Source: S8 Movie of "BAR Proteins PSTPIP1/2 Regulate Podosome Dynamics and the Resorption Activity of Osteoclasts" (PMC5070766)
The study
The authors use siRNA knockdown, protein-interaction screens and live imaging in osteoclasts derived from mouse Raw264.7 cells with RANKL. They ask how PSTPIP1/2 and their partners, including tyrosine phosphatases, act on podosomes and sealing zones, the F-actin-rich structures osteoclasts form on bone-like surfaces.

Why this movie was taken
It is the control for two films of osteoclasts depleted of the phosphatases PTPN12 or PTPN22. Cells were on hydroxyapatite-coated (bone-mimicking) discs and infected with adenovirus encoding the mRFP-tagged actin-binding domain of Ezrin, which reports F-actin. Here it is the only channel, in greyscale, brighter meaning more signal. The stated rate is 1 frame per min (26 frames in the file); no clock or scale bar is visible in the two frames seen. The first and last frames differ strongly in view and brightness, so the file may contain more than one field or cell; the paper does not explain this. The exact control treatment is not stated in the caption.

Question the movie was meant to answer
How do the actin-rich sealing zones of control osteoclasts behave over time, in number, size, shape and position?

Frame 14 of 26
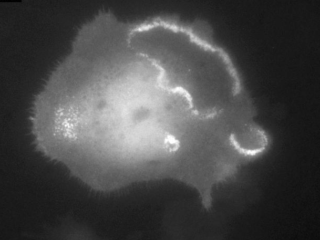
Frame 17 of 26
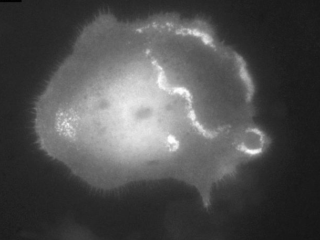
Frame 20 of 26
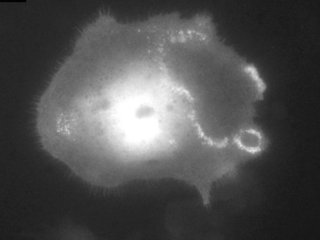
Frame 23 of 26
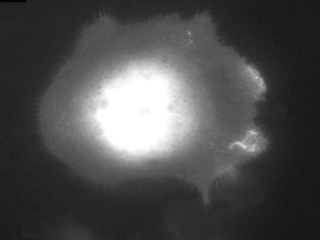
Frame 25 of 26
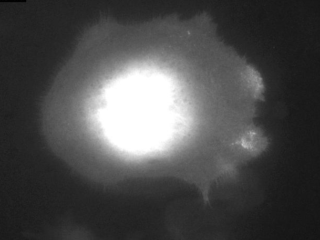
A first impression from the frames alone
Distant podosome assemblies of different age and type are lost almost together as the probe signal surges in the cell body. Seen: the compact patch (present since frame 1) nearly vanishes by frame 20. The inner wall and upper outer arc break up in frames 19-21. The old-belt puncta, which had lasted about 15 frames, fade over about 20-23. The two patches at the far margin outlast them. The body starts to brighten at frame 19 and saturates, while the outline barely changes. Inference: asynchronous local turnover should not remove assemblies on opposite sides of the cell in the same few minutes, so a cell-wide signal is likely. A calcium or RhoA/myosin pulse, or a calcium-driven shift of actin from periphery to perinuclear region as described in other cell types, could also explain the central rise in an F-actin probe. Light damage is a serious alternative. Belt fragmentation had already begun by frame 14, so the signal could finish the collapse but not start it.

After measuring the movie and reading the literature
One osteoclast loses most podosome structures within minutes
In one control bone-eating cell, most of its separate actin adhesion structures faded within about six minutes while the actin-marker signal fell in the outer sheet and rose in the cell body, with almost no change in outline; the cause was not tested.

Limits first. This is one cell, in one of six movies examined and one of four controls. No test of cause is possible: there is no calcium, RhoA, volume or depth signal, no reduced-light film and no frame after 25. The paper's S4 Fig, which shows this experiment, was not available.

Osteoclasts on mineral keep several sealing zones at once, and these normally grow, fuse and vanish on separate schedules. Here 32 of 46 structured tiles reached half contrast in frames 19-23; 7 never did. The compact patch was half gone by 19-20, the upper arc by 20, the lower inner wall by 21-22 and the old-belt remnant by 22-23. Remnant puncta held at 28-38 through frame 19 and fell to 2 by 24. The right arc and ring lasted longest. The peak five-frame tile loss, 0.76, exceeds the highest elsewhere, 0.57, but on a second measure the margin over the PTPN12-depleted film is thin (0.59 against 0.56).

The losses cluster; they are not simultaneous. The arc had declined since frame 11-12, the old belt since frame 2 and the compact patch since 17-18, before the body rise became clear at 19. So the first reader's observation stands with "almost together" read as a spread of about six minutes.

Centre signal rose by about 0.30 million units while the periphery fell by the same amount, with steady background, position and area. Saturation makes this balance approximate. Lamella dims as well as podosomes, though the former sealed area brightens slightly. Edge gradients at left, bottom and tail soften, which fits thinning but leaves some defocus possible.

My reading, about 50%, is partial rounding or contraction in place with reduced podosome renewal. Podosomes with a 2-4 min half-life on glass would then fade everywhere without being individually dismantled. Against a full stop, the right arc brightened until frame 20 and the lower wall still moved to frame 21; and half-lives of 1.1-1.9 min at four sites are faster than the quoted value.

The calcium actin reset fits poorly: it peaks within a minute and reverses within five. RHOA/ROCK activation is a plausible trigger because it disorganises osteoclast podosomes, but so is light or stress damage, as the event ends the film. The three other controls and the PTPN22 film lack the event; the PTPN12 film has a slow loss only.

The nearest opened paper (PMC10834693) reports drug-induced podosome collapse. What is left as new is one unexplained instance without a stated drug: a modest lead.

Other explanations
These are partly different levels (description or trigger), so they are not meant to sum to one.
1) Light damage, early death or detachment as the trigger: about 45%. For: one cell, at the end of the film, no recovery seen, 25 usable frames against 30-32 in the others. Against: five other films at one frame per min keep structures or lose them slowly; no blebbing; area -2%. S8 exposure was not found.
2) RhoA/ROCK pulse as the trigger: about 25%. For: known to disorganise osteoclast podosomes. Against: nothing measured; little retraction.
3) Calcium actin reset: about 10%. For: direction of transfer. Against: published reset peaks in under 1 min and reverts within 5; here progressive over about 6 min, not reversed. A perinuclear ring would be hidden by saturation.
4) Focus or exposure artefact: about 10%. Against: steady background, bottom filopodia texture unchanged, right ring sharp at 20-21, different loss times. For: left, bottom and tail edge gradients all fell (0.151 to 0.069; 0.089 to 0.054; 0.058 to 0.033, frames 18-25), compatible with thinning or some defocus.
5) Coincidence of independent turnover: about 15%. For: tile loss 0.55 in control S1, loss already under way at three sites, staggered times. Against: 0.76 peak, low gain, old-belt rate change.
6) Probe released by podosomes alone: about 10%. Against: lamella without podosomes dims too; the two contributions were not separated.

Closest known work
Nearest opened: PMC10834693 (passages): microtubule depolymerisation releases GEF-H1, activates RHOA/ROCK and disorganises osteoclast podosomes; cites rapid collapse of the adhesion structure with nocodazole. Same: rapid cell-level collapse. Differs: drug induced. Left as new: only that a similar-looking collapse, with probe shifting to the body, occurred without a stated drug in one cell.
PMC5482982 (passages): sealing zones disassemble between pit episodes; hours scale, cell moves away, 7-21 min frames.
PMC5140269 (passages): calcium reset of actin; seconds to under 5 min, reversible, other cell types.
PMC5979552 (keyword search only): nothing relevant found. Not opened, abstract openings only: PMC3900720 (Myo9b and Rho), PMC4179490 (TLR-signalled podosome disassembly in dendritic cells), PMC8639228 (TUBB6).

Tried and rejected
Gain or exposure change (background and cell total nearly constant). Drift. Masking by haze (at most 3% saturation except upper inner wall). Strict simultaneity (half-loss spread over frames 18-25). A clean wave from the body: the compact patch near the body goes early, but the upper arc over 100 px away goes at 19-20 while similarly distant right-hand sites last to 25. The S9 drop at frames 28-29 is partly overall dimming (mean 80.6 to 73.5) and was not counted as a match. High-pass rises in the compact and inner-wall ROIs after 20-21 come from the edge of the bright body. Could not be run: S4 Fig, reduced-light film, recovery, volume control, mass balance with saturated pixels, separating podosome from lamella contributions to the peripheral fall.

